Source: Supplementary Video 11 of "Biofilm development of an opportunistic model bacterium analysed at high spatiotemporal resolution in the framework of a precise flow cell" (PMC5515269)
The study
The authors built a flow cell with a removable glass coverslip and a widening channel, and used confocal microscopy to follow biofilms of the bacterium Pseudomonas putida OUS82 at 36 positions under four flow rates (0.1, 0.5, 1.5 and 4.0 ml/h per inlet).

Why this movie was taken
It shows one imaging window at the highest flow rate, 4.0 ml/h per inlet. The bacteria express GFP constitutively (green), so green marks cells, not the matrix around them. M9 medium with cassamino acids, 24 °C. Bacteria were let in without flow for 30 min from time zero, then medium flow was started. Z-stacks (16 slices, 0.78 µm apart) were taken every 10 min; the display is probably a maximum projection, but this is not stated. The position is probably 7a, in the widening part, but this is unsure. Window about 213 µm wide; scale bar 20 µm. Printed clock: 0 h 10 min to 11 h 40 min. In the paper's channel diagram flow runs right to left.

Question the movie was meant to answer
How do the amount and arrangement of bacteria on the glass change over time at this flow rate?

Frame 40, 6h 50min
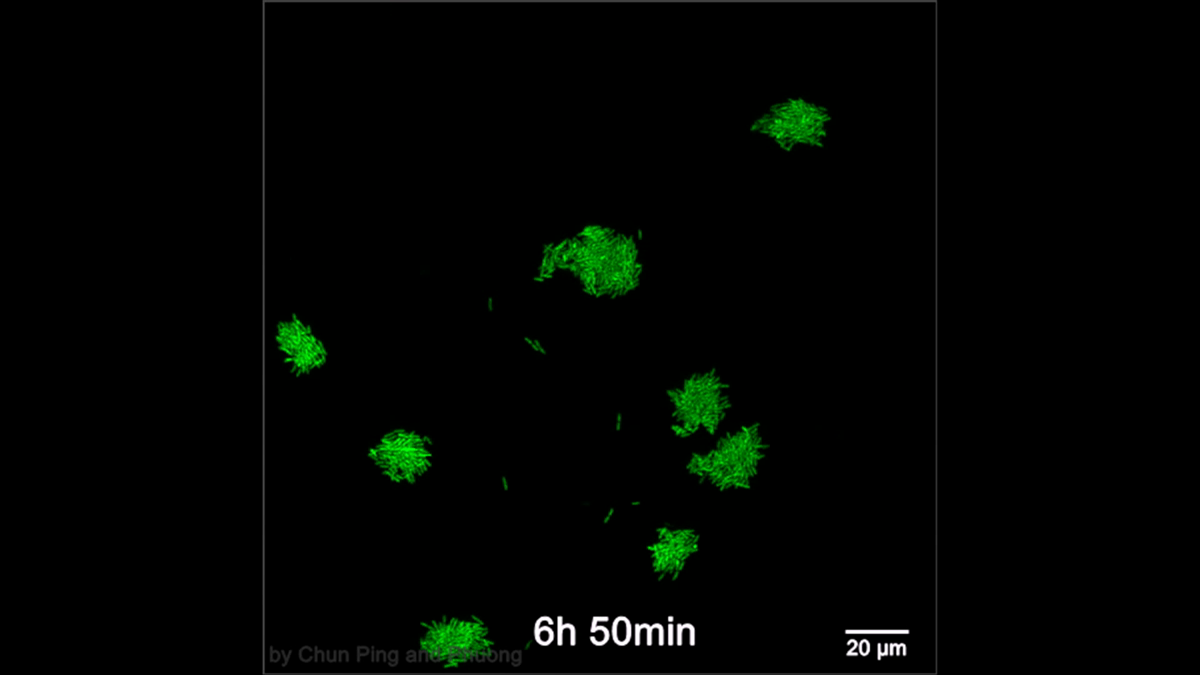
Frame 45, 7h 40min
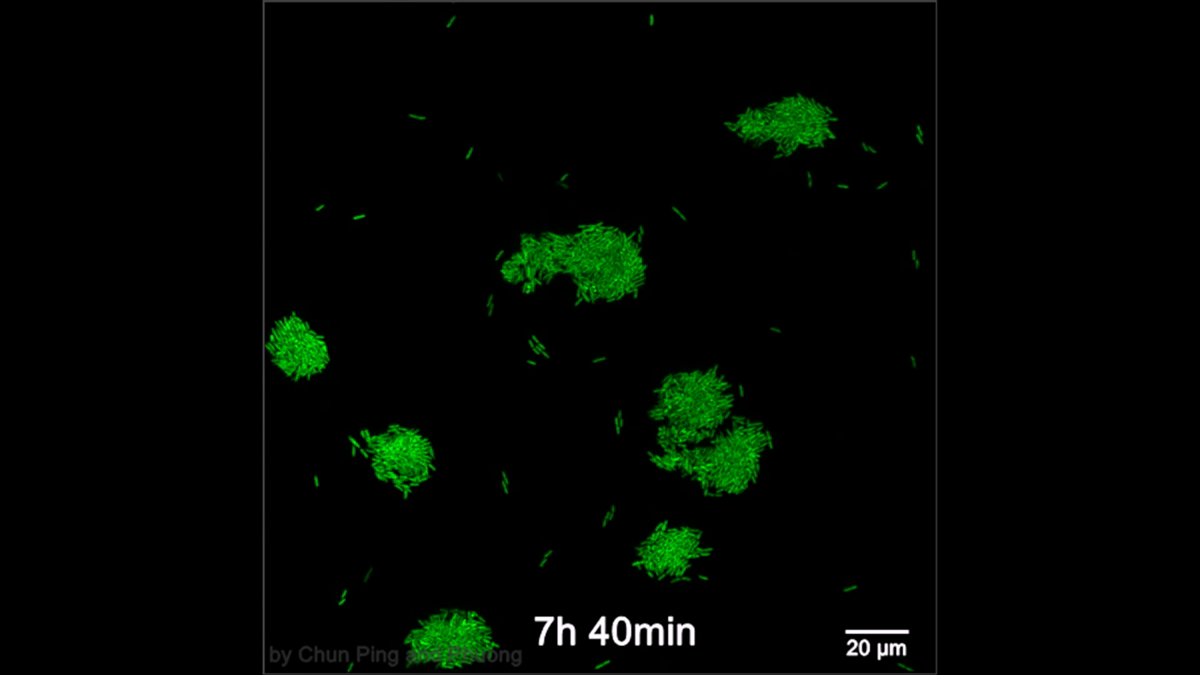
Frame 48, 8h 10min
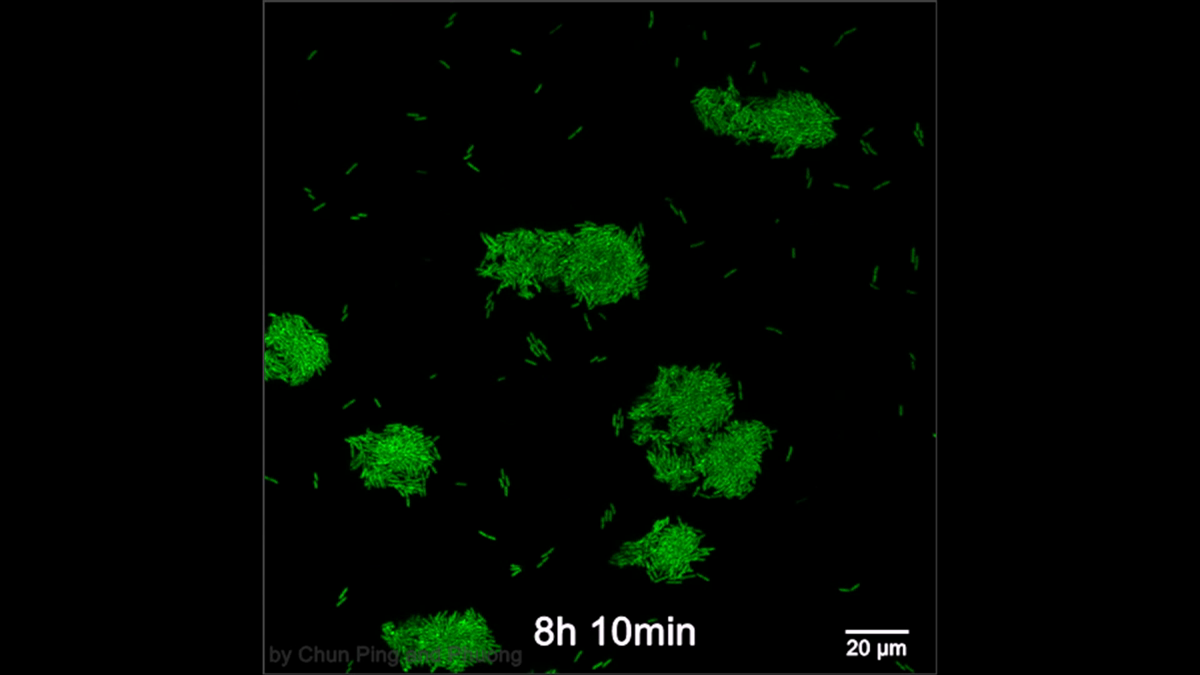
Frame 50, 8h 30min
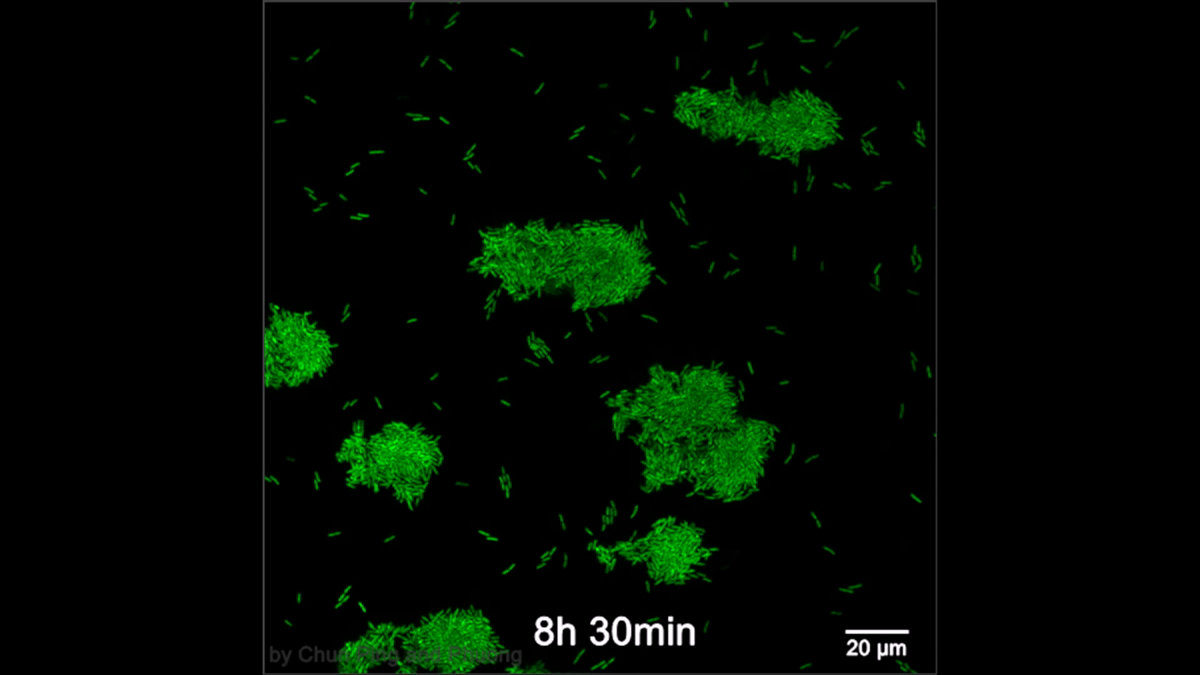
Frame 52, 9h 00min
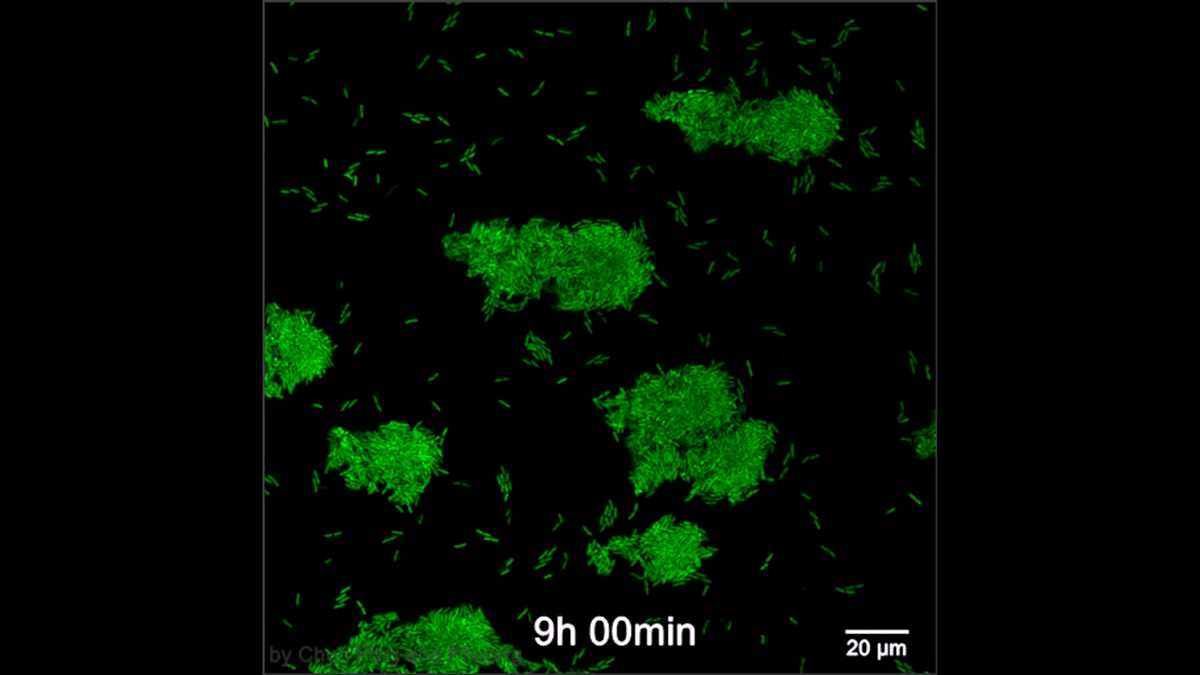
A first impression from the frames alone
Settlers seem to grow at the early founder rate until shortly before release, and young groups are lost with old colonies. Seen: the rod that settles below the central colony by 5h40 becomes roughly twenty cells by 9h40, and another rod seen from 6h20 builds a tight group of perhaps a dozen or more by 9h50. By eye both fit about one doubling an hour, similar to the first founders. The second group then breaks up between 10h10 and 10h40 with the old colonies. Inference: growth near the glass had not clearly slowed before release, so gradual bulk starvation is a weak trigger, and colony age or size is not the only timer. Abrupt local oxygen or nutrient loss, or a secreted or upstream cue, remain possible.

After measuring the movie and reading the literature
Settled bacteria kept growing until the biofilm broke
In one movie, bacteria that had settled on the glass for 40 minutes or more kept doubling about every 45 minutes, at least as fast as the first settlers, up to the point where the colonies began to open, and within the next hour nearly all groups, young and old, broke up.

First, what could not be shown. Growth during release could not be measured in established settlers (12 steps, interval -0.131 to 0.133), so an abrupt starvation lasting one or two frames is open. The cause was not tested. Of four other flow panels, two repeat the result, one cannot tell and one leans against.

Bacteria that settle between colonies test why a biofilm lets go: if food or oxygen had been running down around them, they should slow before leaving. The two groups named by the first reader are real. One starts as a rod at 5h40, grows 14-fold in area by frame 54, then fuses with a colony, with a second settler joining, so its late count is not purely growth. The other grows from a rod at 6h20 until frame 58 and is gone by frame 62. The late slope of both is 18-27% lower; cells hiding one another in the projection may explain this, but I could not correct it.

Isolated objects avoid that problem. Founders doubled in about 51 min (58 steps). Settlers in place for 40 min or more gained 0.153, 0.165 and 0.164 per frame in frames 50-54, 55-57 and 58-59 (215, 167 and 50 steps), at least the founders' 0.136; in frame 59, 13 of 14 still grew. All singles together read 0.14-0.15 until frame 58 and 0.097 at frame 59. A longer time gap shows up as a larger step and dimming has little effect. Cells look shorter during release, but by age lengths are steady: there are simply more newcomers.

Colonies begin to lose signal at frames 57-58; settlers of both age classes start vanishing at frame 59, about 16 of 92 steps for established ones, and stop at frame 63. Cells then on the glass, left behind or newly settled, grow about 20% more slowly.

So gradual starvation of cells on the glass is unlikely to have started release here, and age or size is not the only timer. A signal, a product of opening colonies, sudden oxygen loss or a flow event all remain.

Two cautions: labels of frames 52-64 are probably 10 min late, and the window matches no tile of the published 4.0 ml/h mosaic.

The source paper already reports constant doubling and argues against nutrient limitation. Starvation and quorum sensing are known P. putida triggers. What is left as new is settler growth by age up to colony opening, in one window.

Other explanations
1. Gradual bulk carbon or oxygen starvation. For: established P. putida trigger; late lineage slopes and the 1.5 ml/h panel. Against: established settlers do not slow to f59; 2 of 4 panels agree. About 12%.
2. Abrupt starvation or oxygen loss in one or two frames. For: growth reads lower in f60-62 and stays about 20% lower after. Against: settlers present at f63 grow again at 0.116 next frame. Not excluded, since n is 12 in established settlers. About 25%.
3. Starvation or quorum response only inside large colonies, whose opening releases a product onto neighbours. For: colonies lose signal 1-2 frames before settlers. Against: nothing direct; interiors unmeasured. About 25%; overlaps with the shared-cue account.
4. Flow or handling event. For: abrupt, ends at f63; Video 11 is probably not the run shown in the mosaic, so regular timing in the published runs does not rule it out. Against: total dispersal occurs in all 7 published runs. About 10%.
5. Display, focus, matching or clock artefact: under 5% for growth before release; the clock label error is probable.

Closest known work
Nearest: PMC5515269 (source, opened): constant doubling time, nutrients not limiting, upstream metabolites postulated. Left as new: growth of individual settlers by time on the glass, measured up to colony opening, and their loss with the colonies.
PMC4309448 (opened, passages): P. putida IsoF cells leave microcolonies one by one under quorum sensing and putisolvin, some resettle, and colonies later collapse suddenly with nutrients 'probably limiting'. Same escape and collapse; no growth measurement before collapse in the passages read.
PMC5741744 (opened, passages): P. putida biofilm in batch disperses at onset of stationary phase through the stringent response. Same species; opposite growth state.
PMC13769525 (opened, passages): early P. fluorescens colonies in M9 with casamino acids, Td 35-44 min by cell counts; dispersal appears only as background in the passages read.
PMC10547774 (opened, passages): P. putida detachment by shear change; different cause.
PMC10617509, PMC8459498, PMC3419228: abstracts only; P. aeruginosa dispersal by starvation or respiratory inhibition.

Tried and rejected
Lineages C and D: fuse with colonies at f49 and f53. Growth dip at 8h40-9h00: explained by the label error. Shortening of cells during release as a sign of slowing: explained mostly by newcomers. Group growth in f60-62: cells are leaving, so not a growth measure. Locating Video 11 in the mosaic: no match. First Video 7 run gave no output; repeated. My first draft said 3 of 4 panels repeat and that left-behind cells went on growing; the counts do not carry either, since cells present after release may be newcomers.

